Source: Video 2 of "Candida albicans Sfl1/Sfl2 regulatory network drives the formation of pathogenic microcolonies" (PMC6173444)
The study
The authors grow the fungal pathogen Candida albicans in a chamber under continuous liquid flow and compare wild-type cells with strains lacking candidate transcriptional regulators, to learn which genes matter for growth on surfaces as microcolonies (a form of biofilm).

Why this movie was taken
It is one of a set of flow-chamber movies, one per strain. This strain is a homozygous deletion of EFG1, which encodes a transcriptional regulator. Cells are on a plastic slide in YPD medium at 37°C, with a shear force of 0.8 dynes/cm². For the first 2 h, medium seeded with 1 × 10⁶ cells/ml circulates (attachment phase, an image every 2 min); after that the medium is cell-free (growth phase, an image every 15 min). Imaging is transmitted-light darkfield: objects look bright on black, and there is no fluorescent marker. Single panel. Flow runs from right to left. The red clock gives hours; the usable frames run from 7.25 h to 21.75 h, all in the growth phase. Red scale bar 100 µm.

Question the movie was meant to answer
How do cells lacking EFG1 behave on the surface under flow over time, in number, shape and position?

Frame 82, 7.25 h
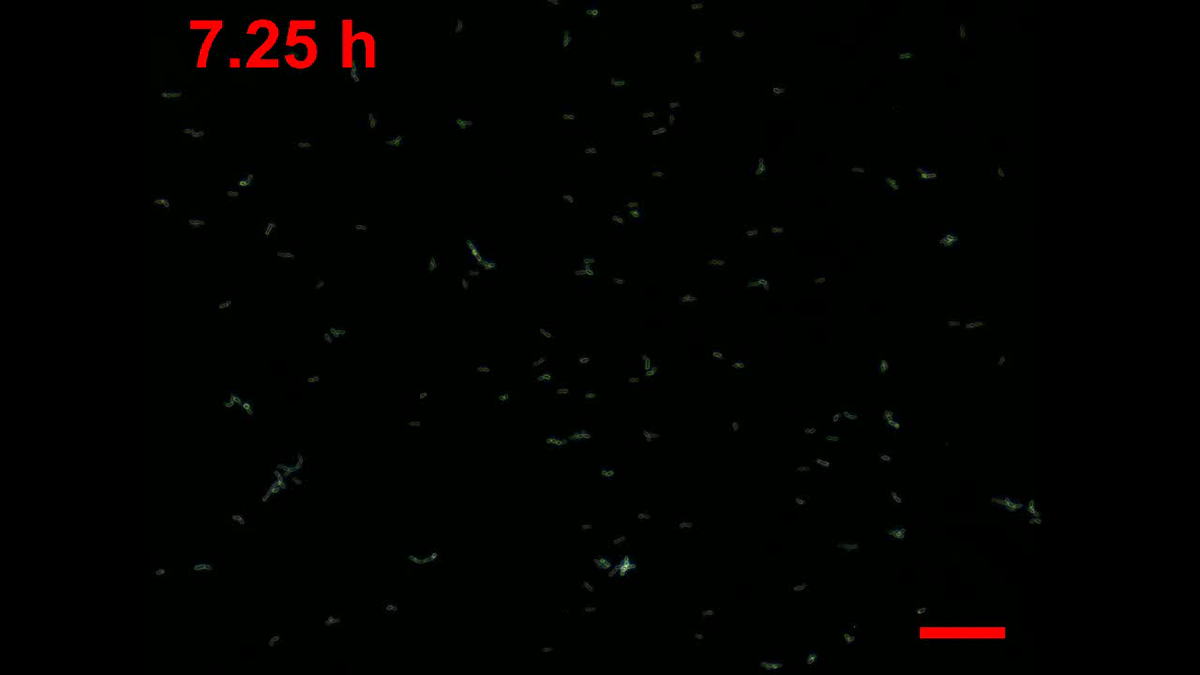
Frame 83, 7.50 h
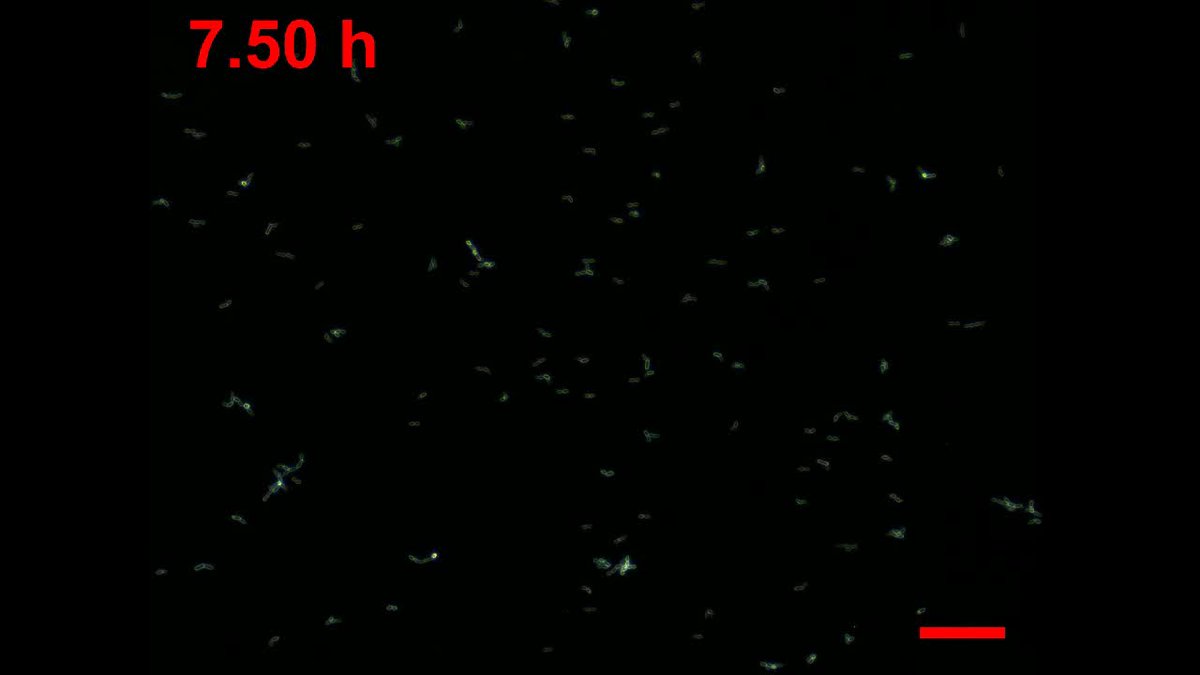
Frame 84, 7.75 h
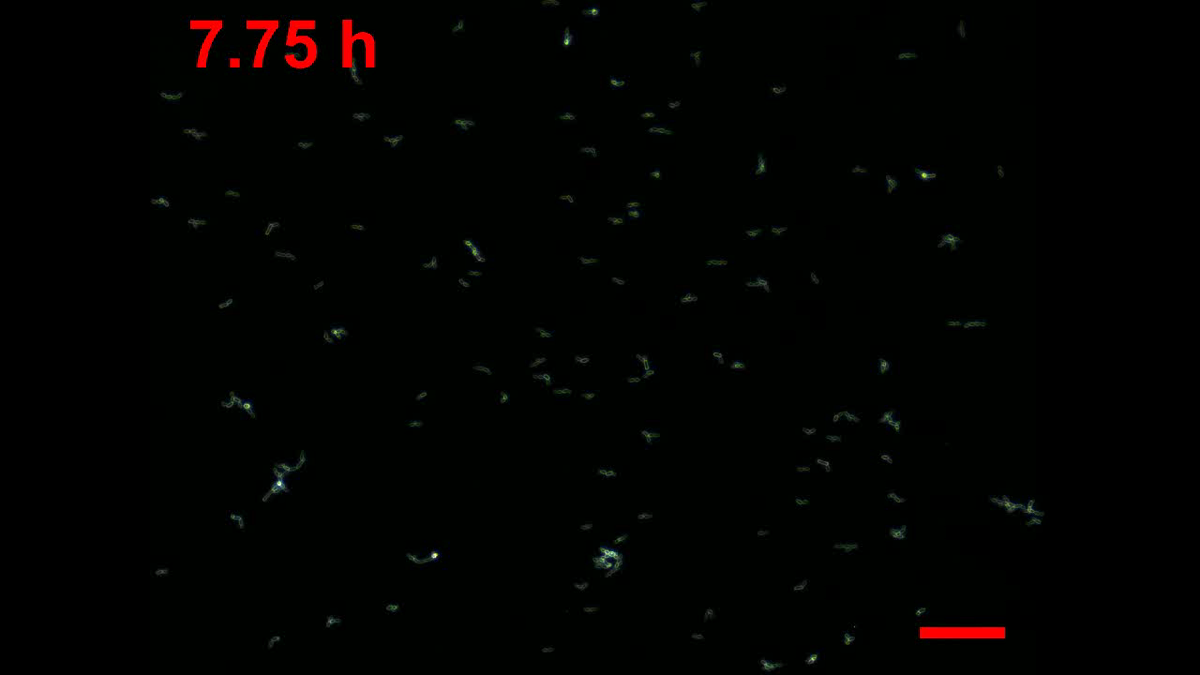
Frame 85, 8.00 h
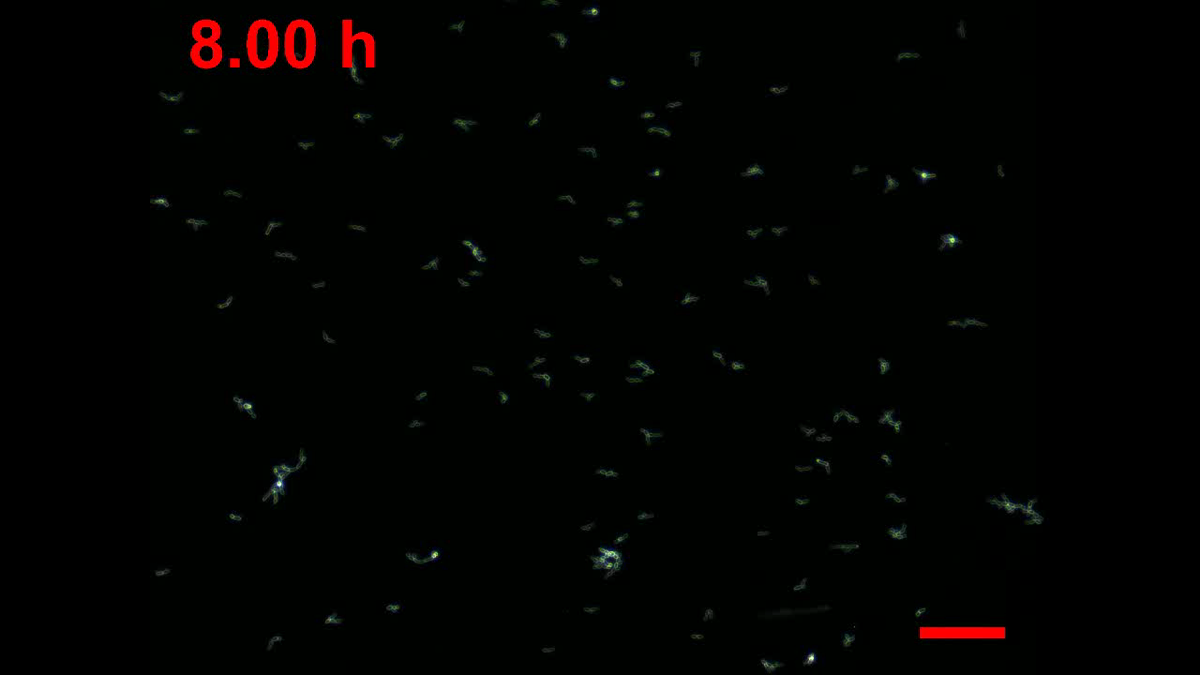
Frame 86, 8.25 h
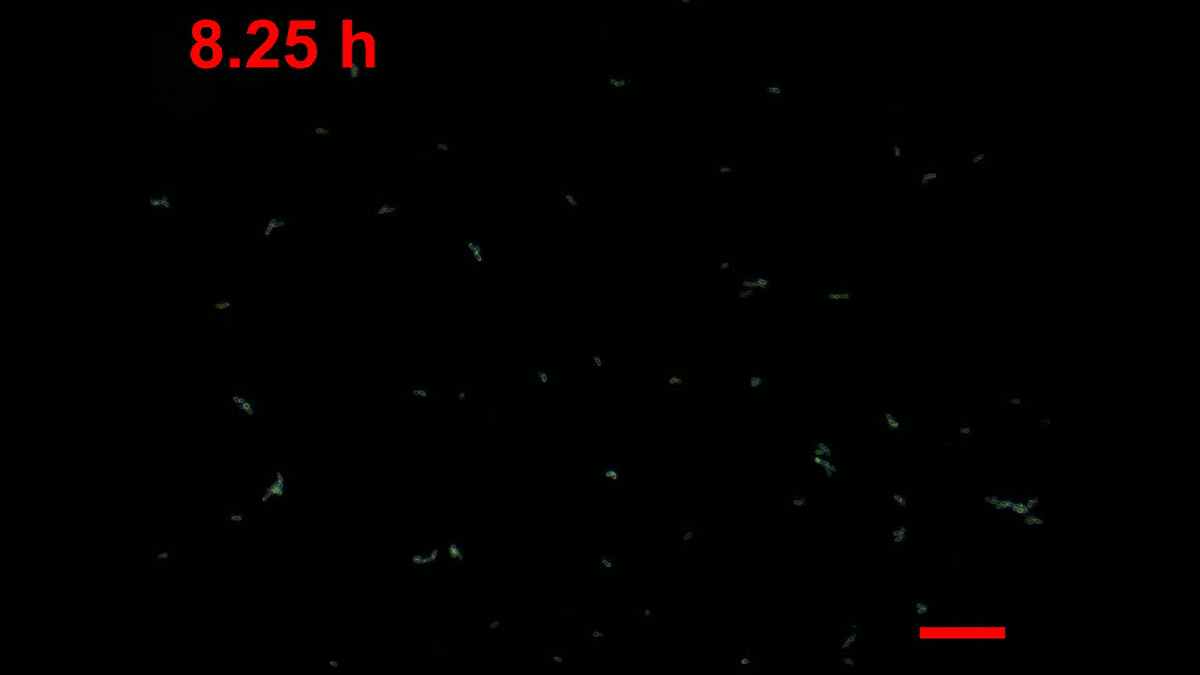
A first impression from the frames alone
Attached cells are lost in repeated synchronous pulses, roughly hourly, often with simultaneous replacement. Seen: units hold and bud for several frames, then most sites change within one 15-min interval (into 8.25, 9.25, 10.00, 11.00, 11.50, 13.00, 14.25, 15.75, 16.75, 17.50, 18.25, 19.75 and 21.25 h, plus partial losses). Gaps run from about 0.5 to 1.5 h, irregular but clustered near the cells' own doubling time of about 1 h. In several pulses the unit number stays level or rises (11.50, 15.75, 16.75 h), so the same event detaches and deposits cells. Inference: independent failure of weak adhesins would be staggered, so something couples the whole surface. Candidates are bubbles or pump pulses, a brief flow stop that lets cells settle, or a relaxation cycle in which upstream growth builds drag until it sloughs and sweeps downstream. The last would make the rhythm biological; the movie cannot separate them.

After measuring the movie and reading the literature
Weakly held yeast leave the surface in bursts
In one movie, yeast lacking EFG1 hold on and bud for about an hour, then most are swept away and partly replaced within one 15-minute interval, 14 times over; the normal strain and one other mutant show weaker bursts in the same kind of chamber, so a disturbance of the flow is the likeliest cause, though that is untested.

The cause could not be tested: no pressure or flow log, no seconds-scale frames, no view upstream. The pattern itself could be, and the first reader's observation holds for this one efg1 movie.

After 7.25 h, units stay put and bud for a few frames, then most vanish within one 15-min interval. Once specks and clock pixels are left out, 14 of 14 pulse intervals lose at least 62% of movable units, 385 of 474 in all. One constant loss rate is excluded. Some other intervals lose a part, for example 7 of 14 into 11.00 h. Newcomers exceed the quiet average in 13 of 14 pulses, but unit number held or rose in only 4 of 14, so replacement is usually partial. Survivors keep their places and none of 13 pulses tested shows a common shift, so the stage did not jump.

The largest event precedes the reader's frames: cover falls from 37.5% at 7.00 h to 2.5% at 7.25 h, after five hours of little loss. Spacing then averages 1.04 h and is more regular than random.

Two of five other movies show weaker bursts. WT loses 15-23% of bright pixels in six intervals from 2.75 to 6.75 h, against a median of 1.8%, with clear replacement in four. rob1 exchanges small units after 21 h while large colonies stay. ndt80, sfl2 and tye7 show no clear bursts, and neither WT nor rob1 is regular. So bursts are not confined to efg1; the near-hourly regularity was found only there.

The rig is a peristaltic recirculating loop with four filters. A bubble, surge or stop would strip and reseed together, and bubbles are known to strip bacterial films. I put this at about 60%. Against it, no bubble is seen at any of the 14 pulses, and none occurred at 2-7 h. The biological rival, a growth-and-slough cycle along the channel, stands at about 25%: mass doubling was 0.70-1.34 h in 9 of 12 intervals, but biomass in view before a pulse varied about 15-fold and dense cover at 4-7 h did not pulse.

The paper cites the movie only for a filamentation failure and calls WT detachment continual. The same group later showed that efg1 attaches but does not maintain adhesion, and abrupt whole-biofilm detachment is published. What remains is a caution: smooth detachment rates from such a rig may average over bursts.

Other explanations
1. Growth-and-slough relaxation coupled along the channel (about 25%). For: spacing of 1.04 h is near mass doubling, which fell at 0.70-1.34 h in 9 of 12 fitted intervals; more regular than random; the first clearance follows hours of growth; dense moving streaks in WT frames 80, 99, 101, 153 show mass release from upstream. Against: 3 of 12 fits give no such doubling; no local biomass threshold; dense cover at 4-7 h gave no burst. Upstream biomass is unseen. 2. Operator action such as filter or flask change (about 8%): not excludable, but bursts run through about 15 h. 3. Release tied to the cell cycle (about 3%): newcomers arrive in the same intervals. 4. Stage jump, refocus or splice (about 2%): survivors stay and no common shift in 13 of 13. 5. Independent weak-adhesin failure as the whole account (under 1%): excluded by chi2; may explain the loss between pulses.

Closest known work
All four below were opened by keyword, not read whole. Nearest: PMC6707306, same group and system at 23 C: efg1 attaches without a biomass defect at 2 h but fails in adhesion maintenance. Same: loss of attached efg1 cells. Differs: rates fitted as lines; no bursts in the passages read. PMC5715965, same rig: continuous detachment and seeding by frame subtraction; no bursts or bubbles in the passages returned. PMC2647545: abrupt loss of adhesion, whole early C. albicans biofilm displaced at 8-9 h; resembles the 7.25 h clearance, but one event, wild type, with a bubble trap. PMC5460265: a passing air bubble partly strips bacterial biofilm; different organism, bubble applied on purpose. PMC10343153 (search abstract only): efg1 adhesion defect eased by ALS3. Left as new: only the burst-like timing with replacement, in one efg1 movie, of untested cause.

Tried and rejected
Stage jump or common drag: no shared displacement above the null in 13 of 13 pulses. Constant-rate independent loss: rejected. Local biomass threshold: not seen. Shared clock times across movies: do not line up. Regularity outside efg1: not better than random in rob1 late (p 0.24) or WT early (p 0.21). An apparent lower loss of small units was discarded because residual clock pixels and a speck contaminated survivors. Loss scores at ndt80 frames 101 and 105 are out-of-focus moving streaks. WT new/lost counts at frames 80, 99 and 101 include moving streaks, so late WT small-unit scores were not used. tye7 after frame 80 fails the threshold. sfl2 has many scattered losses of 0.2-0.6 without a clear quiet/burst pattern.

